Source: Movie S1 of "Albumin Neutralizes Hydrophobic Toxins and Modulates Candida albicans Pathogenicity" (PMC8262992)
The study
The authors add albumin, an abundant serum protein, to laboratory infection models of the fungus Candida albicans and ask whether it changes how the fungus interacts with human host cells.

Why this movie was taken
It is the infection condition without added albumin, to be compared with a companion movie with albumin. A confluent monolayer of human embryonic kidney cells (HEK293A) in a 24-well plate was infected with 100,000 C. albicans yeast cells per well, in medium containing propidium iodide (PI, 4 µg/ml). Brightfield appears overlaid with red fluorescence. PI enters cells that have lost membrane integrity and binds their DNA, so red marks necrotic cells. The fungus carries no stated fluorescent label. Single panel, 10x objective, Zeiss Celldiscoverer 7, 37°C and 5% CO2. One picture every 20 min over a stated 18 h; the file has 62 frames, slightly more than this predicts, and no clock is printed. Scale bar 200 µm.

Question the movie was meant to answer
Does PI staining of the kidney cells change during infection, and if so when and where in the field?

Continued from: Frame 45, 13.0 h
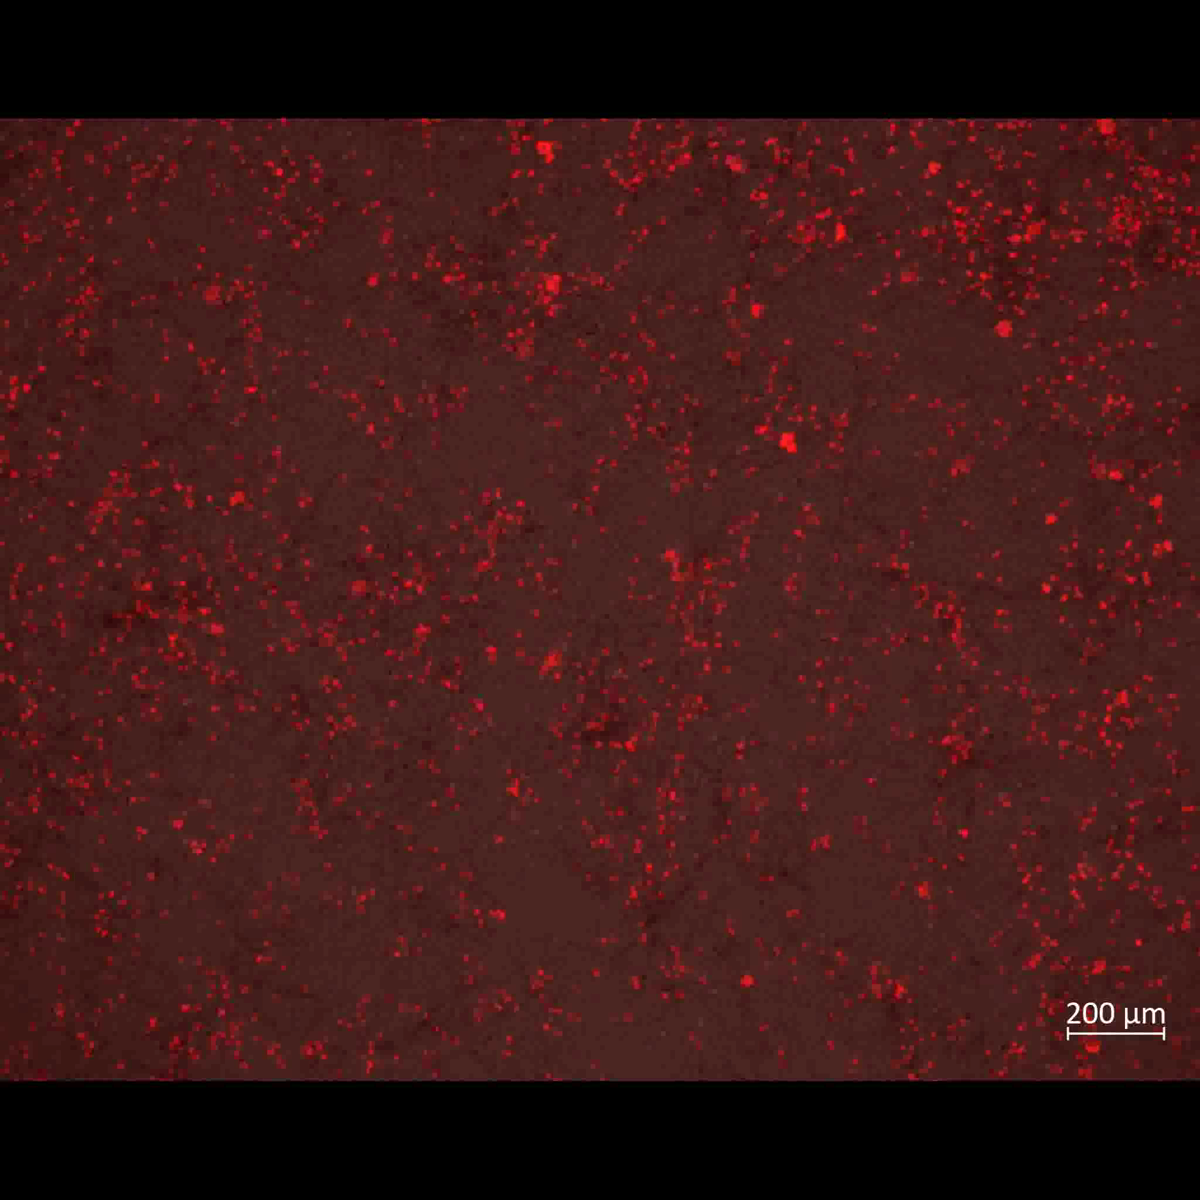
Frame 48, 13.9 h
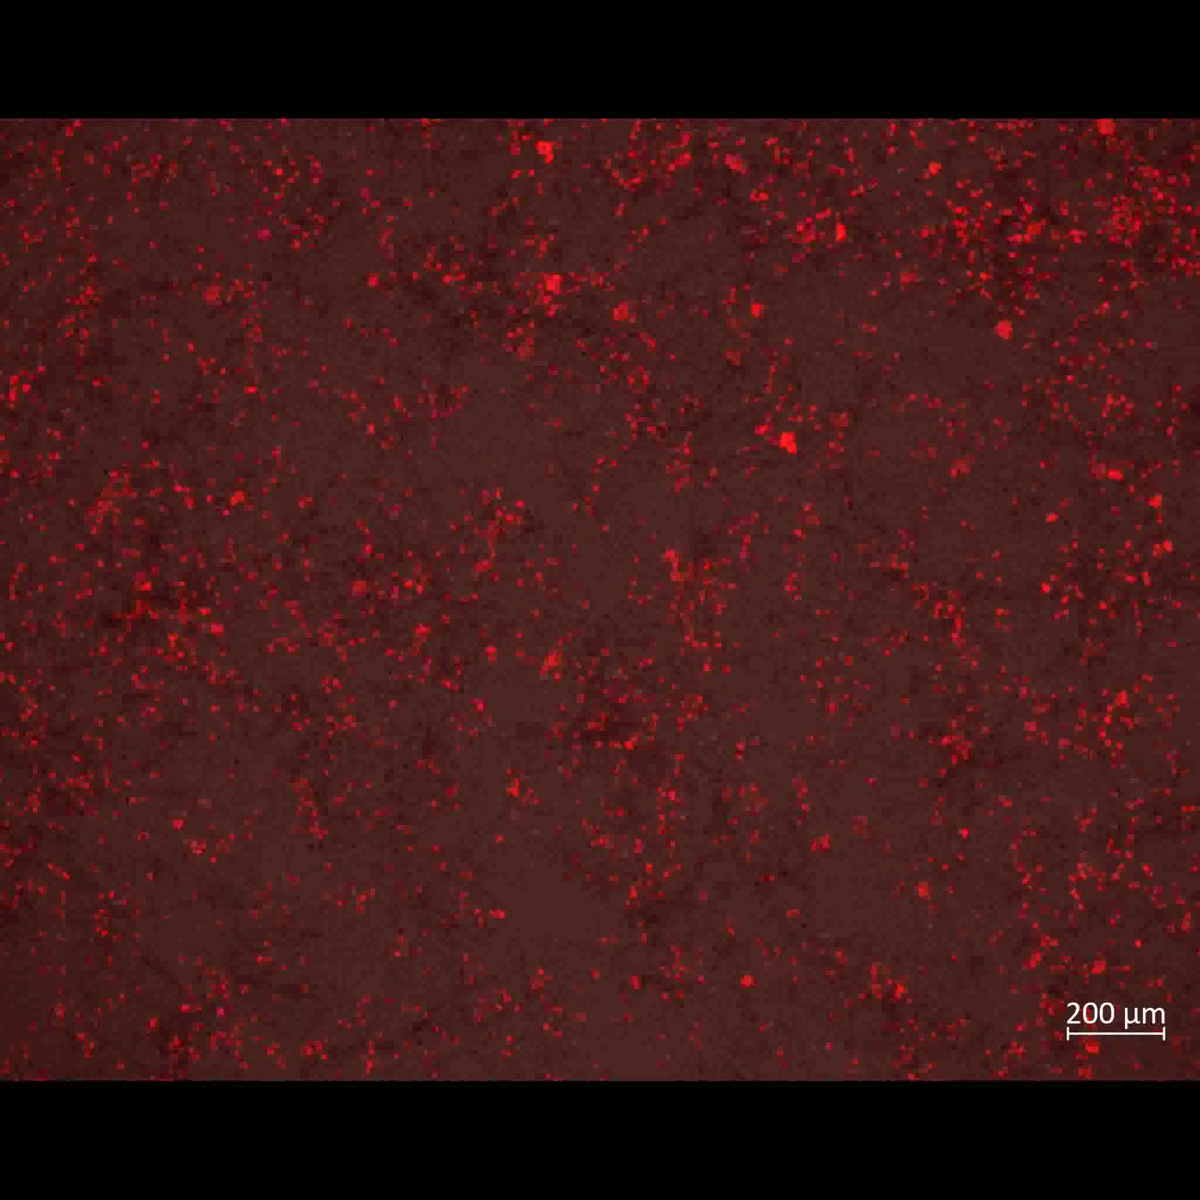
The kidney sheet is still gaining dead cells slowly, while the tissue around them changes more visibly. PI-positive spots rise only modestly, to perhaps 1,700-1,900. Most additions are dim nuclei within existing neighbourhoods, and nearly all older dead nuclei stay in place.

One new PI-positive body, about 30 µm wide, appears right of the upper-centre death group. It is faint at 13.3 h, bright by 13.6 h and then stationary. Several adjoining cells probably became leaky together there, although a dead clump could instead have settled from the medium.

Dark texture deepens and extends around the upper-centre, upper-right and left-hand death groups, and reaches some areas with few PI-positive nuclei. Continued hyphal growth would probably produce this. Fungal cover may then be expanding faster than membranes fail, but compression is hiding dim nuclei, so the two rates cannot be compared closely. Rounding cells could contribute, since no filament is clearly resolved. The lower-centre patch remains relatively spared, so local resistance or low fungal contact persists.

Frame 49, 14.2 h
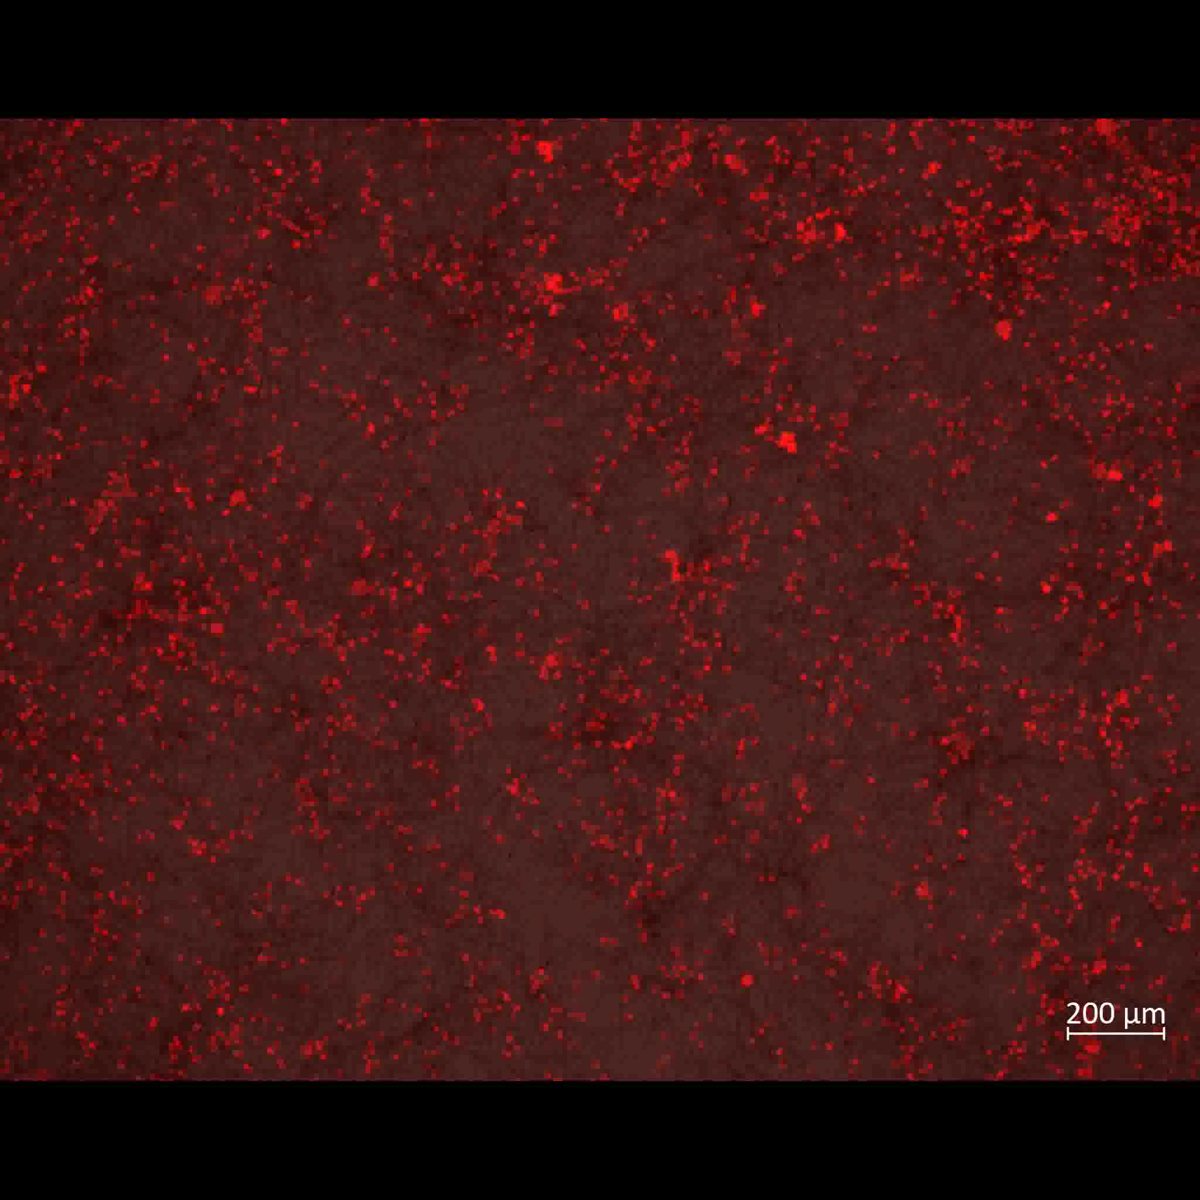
The kidney sheet is still losing membrane integrity, but this single step mostly exposes deaths that built up over several hours. PI-positive spots rise from about 1,700-1,900 to perhaps 2,000-2,300, roughly a fifth of the sheet, because the video re-encodes the picture and most of the added nuclei were already faintly present at 13.9 h. Many fill gaps in existing neighbourhoods, especially at the upper right and along the left, where dead groups now nearly join. The large PI-positive bodies stay put, so no new mass rounding or detachment is evident.

Comparing equally crisp views, the sheet gained about 1,000-1,100 dead cells between 7.1 and 10.6 h, but only about 550-700 between 10.6 and 14.2 h. Killing therefore probably did slow, though less than the views between suggested; merging of crowded nuclei could account for some of the difference.

Fine dark texture now also crosses areas with few dead nuclei, probably a spreading hyphal network, though no filament is clearly resolved. Cells in the lower-central patch mostly still exclude PI, so fungal cover need not kill them immediately. In HeLa cells, hyphae can cross a host cell without breaching its membrane (PMC9246882).

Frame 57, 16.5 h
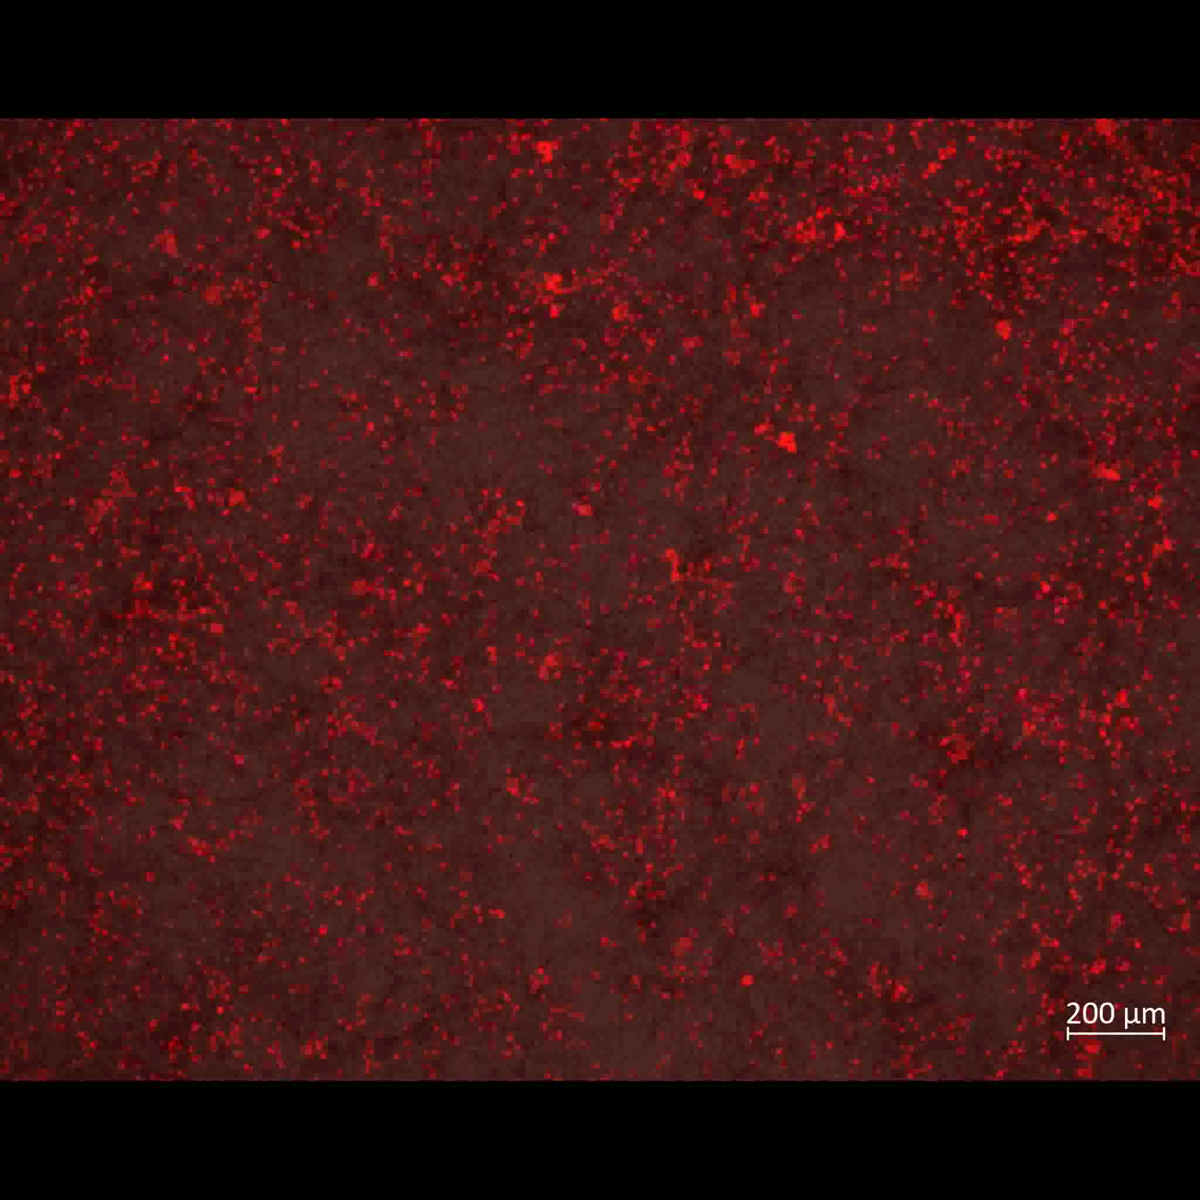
The kidney sheet is now losing cells more diffusely, and faster again. PI-positive spots rise from about 2,000-2,300 to perhaps 2,400-2,800, roughly a quarter of the sheet, with dim additions clearest from 15.0 h onward. Many lie between the older neighbourhoods, including thinly affected tissue between the upper-right deaths and the middle, instead of only thickening them. Compression should be hiding dim nuclei at this point, as it did between 10.9 and 13.0 h, yet the gain is about twice as large, so the renewed rise is probably real.

Spreading hyphae reaching previously spared cells would probably explain this, but accumulated candidalysin, acidification or nutrient depletion by a large fungal mass could now add a shared stress. Several more PI-positive clumps appear by about 15.3 h, including one at the upper left and one near the centre, while the older ones stay put. Parts of the lower-central patch still mostly exclude PI, so any shared stress is not yet uniformly lethal. Dark texture persists, without resolved filaments.

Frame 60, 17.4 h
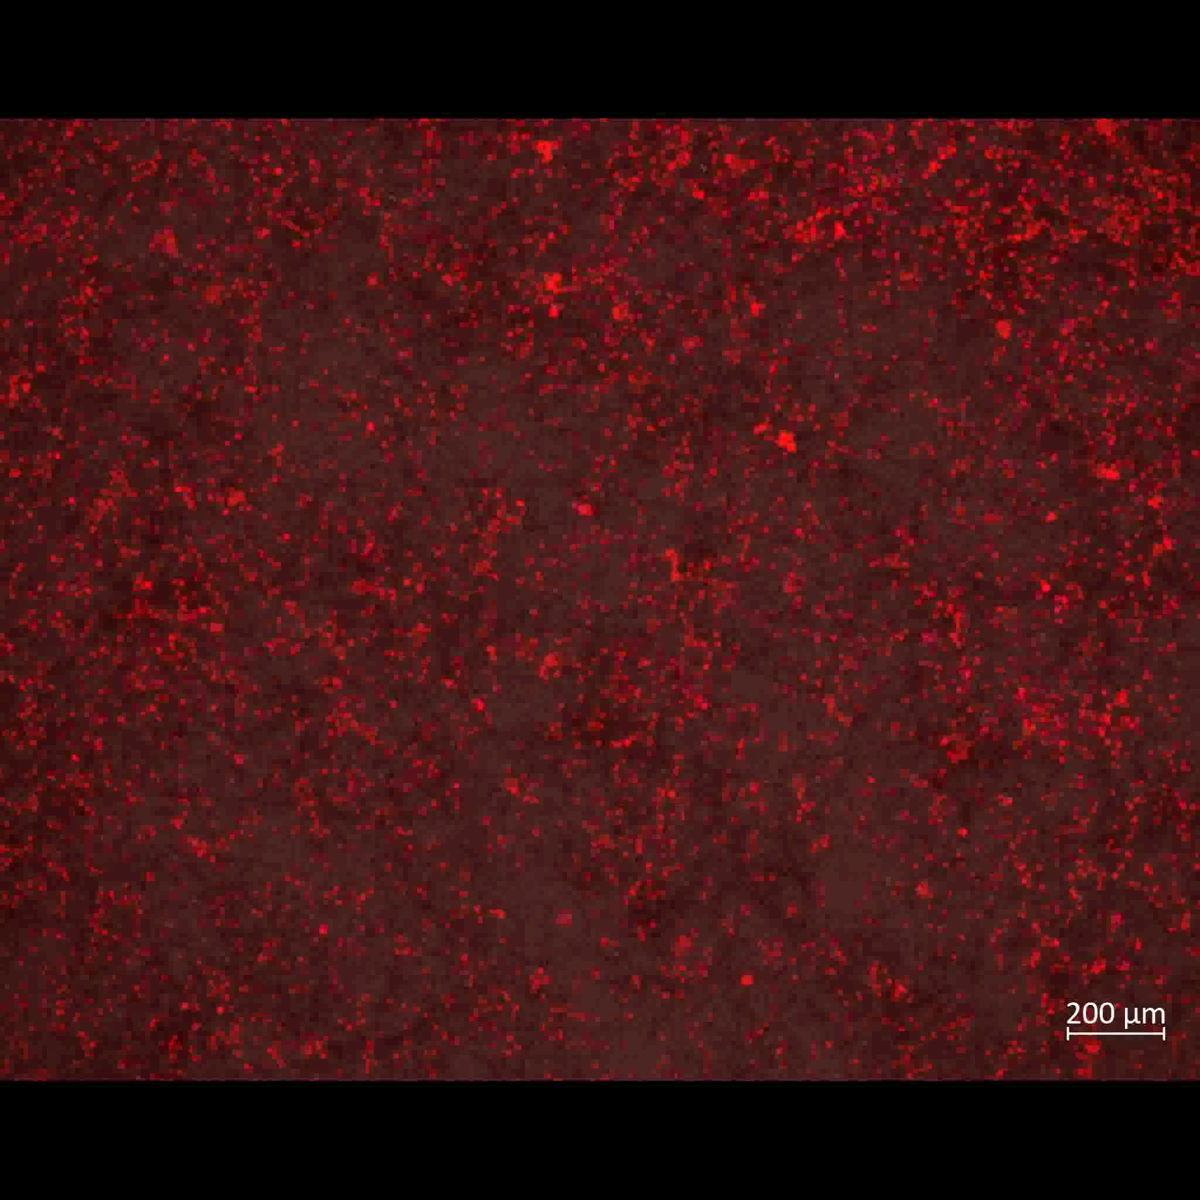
The kidney sheet is still losing membrane integrity slowly and diffusely, with no late collapse. PI-positive spots rise from about 2,600-2,800 to perhaps 2,800-3,100, a gain close to my counting error. Most additions are dim nuclei in the gaps between older death groups, especially across the upper right, around the middle and on the left. A faint PI-positive body also appears in the spared lower-central tissue by 17.1 h, so that patch is not fully protected.

The larger dead clumps stay put, and no hole opens in the sheet, so dead cells probably remain attached or are held in place by fungal growth. Dark texture deepens modestly between death groups and along the left edge, as a thickening hyphal network would probably do, although rounded cells could add to it and no filament is resolved.

Death spreading between old foci still fits wider hyphal contact plus some shared late stress from toxin, acid or nutrient loss; PI cannot separate these. Roughly 70% of the sheet probably still excludes PI.

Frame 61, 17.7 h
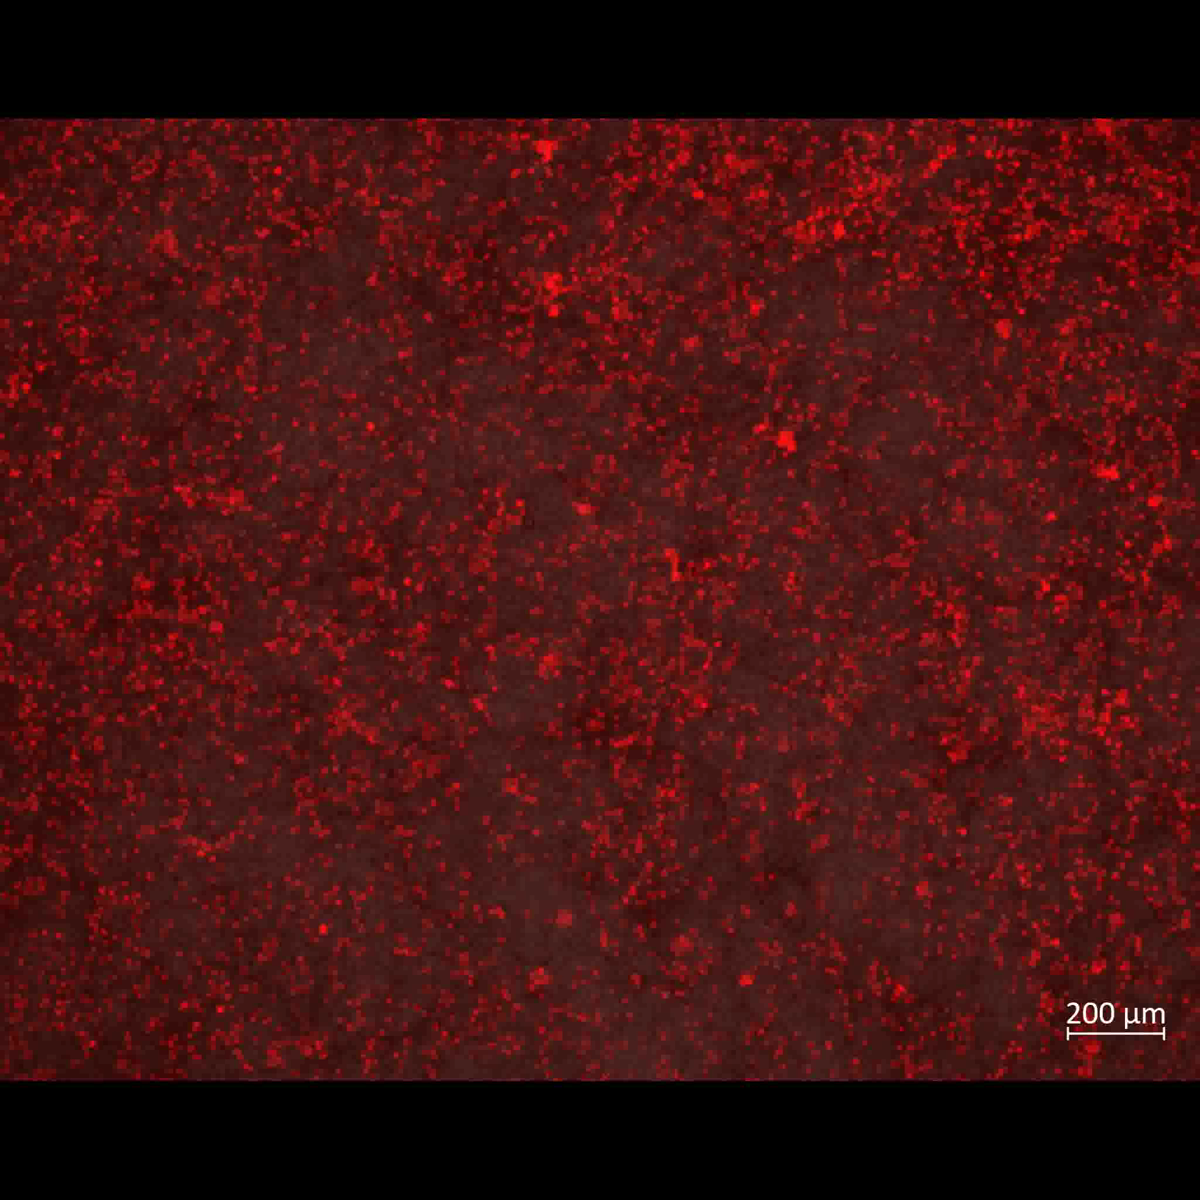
The kidney sheet is still losing membrane integrity at the end, but this step mostly reveals deaths that built up after 14.2 h, because the video is re-encoded here and most of the added nuclei were already faintly present at 17.4 h. PI-positive spots now number perhaps 3,000-3,500, so about 65-70% of the sheet probably still excludes PI; merging of crowded nuclei makes this uncertain.

Comparing only the equally crisp time points, the sheet goes from about 75 spots at 3.5 h to 450-500, 1,450-1,600, 2,000-2,300 and now this count. Killing was therefore brisk from 7.1 to 10.6 h, slower to 14.2 h and brisk again since, and it never stopped. Dim nuclei now fill much of the tissue between old foci, while the upper right and left edge remain densest and the large dying clumps stay put.

Early local injury followed by broad, uneven loss fits hyphae spreading from many sites, probably with candidalysin and late nutrient or acid stress adding to it. Patches near the centre and lower centre remain relatively spared, with roughly half the density of dead cells found at the upper right. PI alone cannot assign the cause; the albumin companion tests whether albumin changes this course.

